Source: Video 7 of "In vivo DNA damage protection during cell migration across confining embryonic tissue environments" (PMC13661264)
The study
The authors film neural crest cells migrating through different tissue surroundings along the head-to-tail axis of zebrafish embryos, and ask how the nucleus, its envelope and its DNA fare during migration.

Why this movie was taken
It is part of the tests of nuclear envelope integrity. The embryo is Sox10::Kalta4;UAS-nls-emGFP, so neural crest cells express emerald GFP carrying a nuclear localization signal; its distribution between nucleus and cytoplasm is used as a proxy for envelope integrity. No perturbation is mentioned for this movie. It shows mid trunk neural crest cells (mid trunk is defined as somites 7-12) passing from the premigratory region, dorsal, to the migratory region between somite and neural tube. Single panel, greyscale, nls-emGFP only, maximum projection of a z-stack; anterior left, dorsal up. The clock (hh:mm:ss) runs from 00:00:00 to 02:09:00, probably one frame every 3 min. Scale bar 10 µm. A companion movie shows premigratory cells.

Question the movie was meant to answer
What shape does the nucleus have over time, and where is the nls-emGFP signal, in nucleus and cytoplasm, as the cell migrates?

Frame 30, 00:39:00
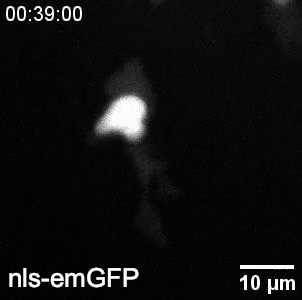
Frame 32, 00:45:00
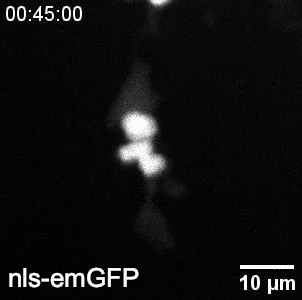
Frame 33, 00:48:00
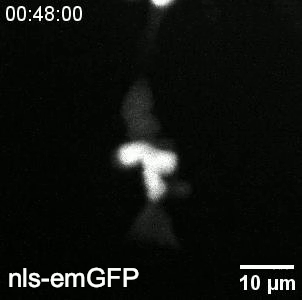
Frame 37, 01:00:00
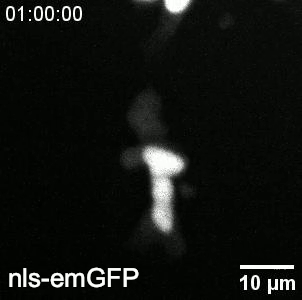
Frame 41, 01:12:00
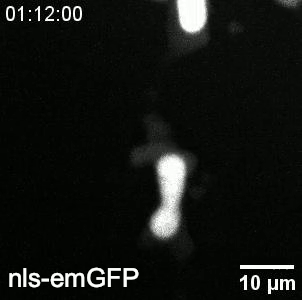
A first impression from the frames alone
The narrow stalk of the leading process forecasts where the nucleus will neck 25-45 min later. Seen: by 00:39-00:45 the process is a thin stalk that opens into a triangular lobe. When the nucleus arrives, it thins to a 3-4 µm strand along the old stalk and swells where the lobe was (01:06-01:24). Its neck lies, by eye, near the old stalk-lobe junction. Inference: the cytoplasm and nucleus may both be casts of the same tissue gap, so the process maps the mechanical route in advance. Alternatively, the cell carries a stable cortical ring there. The notes treat the process and the necks separately and do not make this prediction.

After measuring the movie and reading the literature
Thin cell arm can mark later nuclear neck
In one migrating zebrafish neural crest cell, and less fully in a second of three cells measured, the nucleus later narrowed where the cell's forward arm had been thinnest and then filled the swelling beyond; a third cell did not show this, and the cause is untested.

What is missing comes first. Nothing in this movie labels the tissue or myosin, the spt mutant was viewed but not measured, and the claim rests on three measured cells, of which two support it and one does not.

The leader cell in Video 7 sends a ventral process ahead of its nucleus. By 0:42-0:45 it has a stalk of 1.1-1.4 µm near y=200 px that opens into a triangular lobe. From 1:00 to 1:27 the nucleus lies across this place as an hourglass with its neck at y=196-205, within one micrometre of the old stalk, and its front swells where the lobe was. The first reader's observation is right, with a lead of 15-48 min.

The neck stays at a place and does not ride with the nucleus. The nuclear centroid moves ventrally 3.6 px per frame while the neck creeps 1 px per frame the other way, and projected nuclear area past it rises from 24% to 75-80%. Stalk and neck share the field's lateral slide to within 1.3 µm of a side bud, which may be a branch of the same cell.

The forecast is not general. Within Video 7 it holds for one of three main necks: the dorsal neck at 0:21-0:24 and the one at 0:45 formed where the process had no clear minimum. The nuclear neck is also two to three times wider than the stalk was. In Video 4 a posterior nucleus necks to 2.0-2.8 µm where the process had been an even 4-5 µm, although that neck also stays nearly in place. In Video 14 a control leader repeats the order of stalk, lobe, hourglass and nucleus in the lobe, but its process is dim, its neck is caught in one frame, and I chose it by eye. Three other movies could not test it.

A local constriction fixed in the embryo is my preferred cause, at about even odds. The paper shows that trunk gaps are narrower than nuclei and that loosening somite tissue restores nuclear shape, but that gap is mediolateral and this view shows antero-posterior width. A contractile ring anchored at the stalk would look the same.

I found no such comparison in the parts of the paper I read; Fig. 4a was not available and Supplementary Figs 1-2 were not opened. Narrow spaces moulding nuclei are well known. The nearest opened result is the neuronal leading-process dilation that the nucleus later fills, described as unseen in non-neuronal cells. What remains new is a position match in two of three crest cells, a modest lead to test in many cells.

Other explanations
(1) Contractile ring or adhesion made by the cell and anchored to its substrate at the stalk-lobe junction, about 30%. For: the front hardly advances (y about 245-250) during transit, so an anchored ring also looks tissue-fixed; a lobe that forms ahead of the nucleus resembles the neuronal dilation. Against: the neck does not move with rear or nucleus. Untested: no myosin label. (2) Coincidence, about 20%. For: short profiles with one minimum and one maximum, 1 of 3 necks in Video 7, miss in Video 4, second cell picked by eye. Against: agreement within 1 µm for 10 frames, and the Video 14 order. (3) Geometry only: a nucleus inside a thin process must thin. This is compatible with every cause above and lowers the surprise; it does not by itself explain why the neck stays there about 27 min. (4) Artefact: threshold and drift do not explain it. The authors' 3D drift correction could affect apparent pinning but not easily the process-nucleus match. Out-of-plane turns in the projection remain possible.

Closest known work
Nearest opened: PMC5532600 (keyword passages). Locomoting cortical neurons form a leading-process dilation, then the nucleus elongates and replaces it; the review says this dilation was never observed in migrating non-neuronal cells, and that hourglass shapes occur in cells crossing dense matrix. Same: widening ahead first, nucleus fills it. Differs: proximal, cell-intrinsic, neuron-specific; the passages read do not test a neck fixed in place. Left as new: in crest leaders, the position match between an earlier stalk and a later nuclear neck, seen in 2 of 3 cells, and pinning at a pre-existing stalk in 1. PMC13661264 (opened): confinement deforms these nuclei; no such forecast found. PMC4893160 (keyword passages): trunk leader morphology and protrusions; no such link in the passages. Not opened, search openings only: PMC12307229 (leukocytes dilating a path), PMC11338266, PMC9376816.

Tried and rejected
Background phase correlation for drift gave zero shift, probably fixed-pattern noise; not used, though it is also not support for drift. Tracking dorsal debris failed. The automatic process minimum in frame 30 was set aside because it caught the side branch. A threshold of 60 did not outline the nucleus in Video 14 frame 150, so that neck is read from the picture. Significance of the width correlation was not computed: one cell, smooth profiles. The spt movie was viewed only.

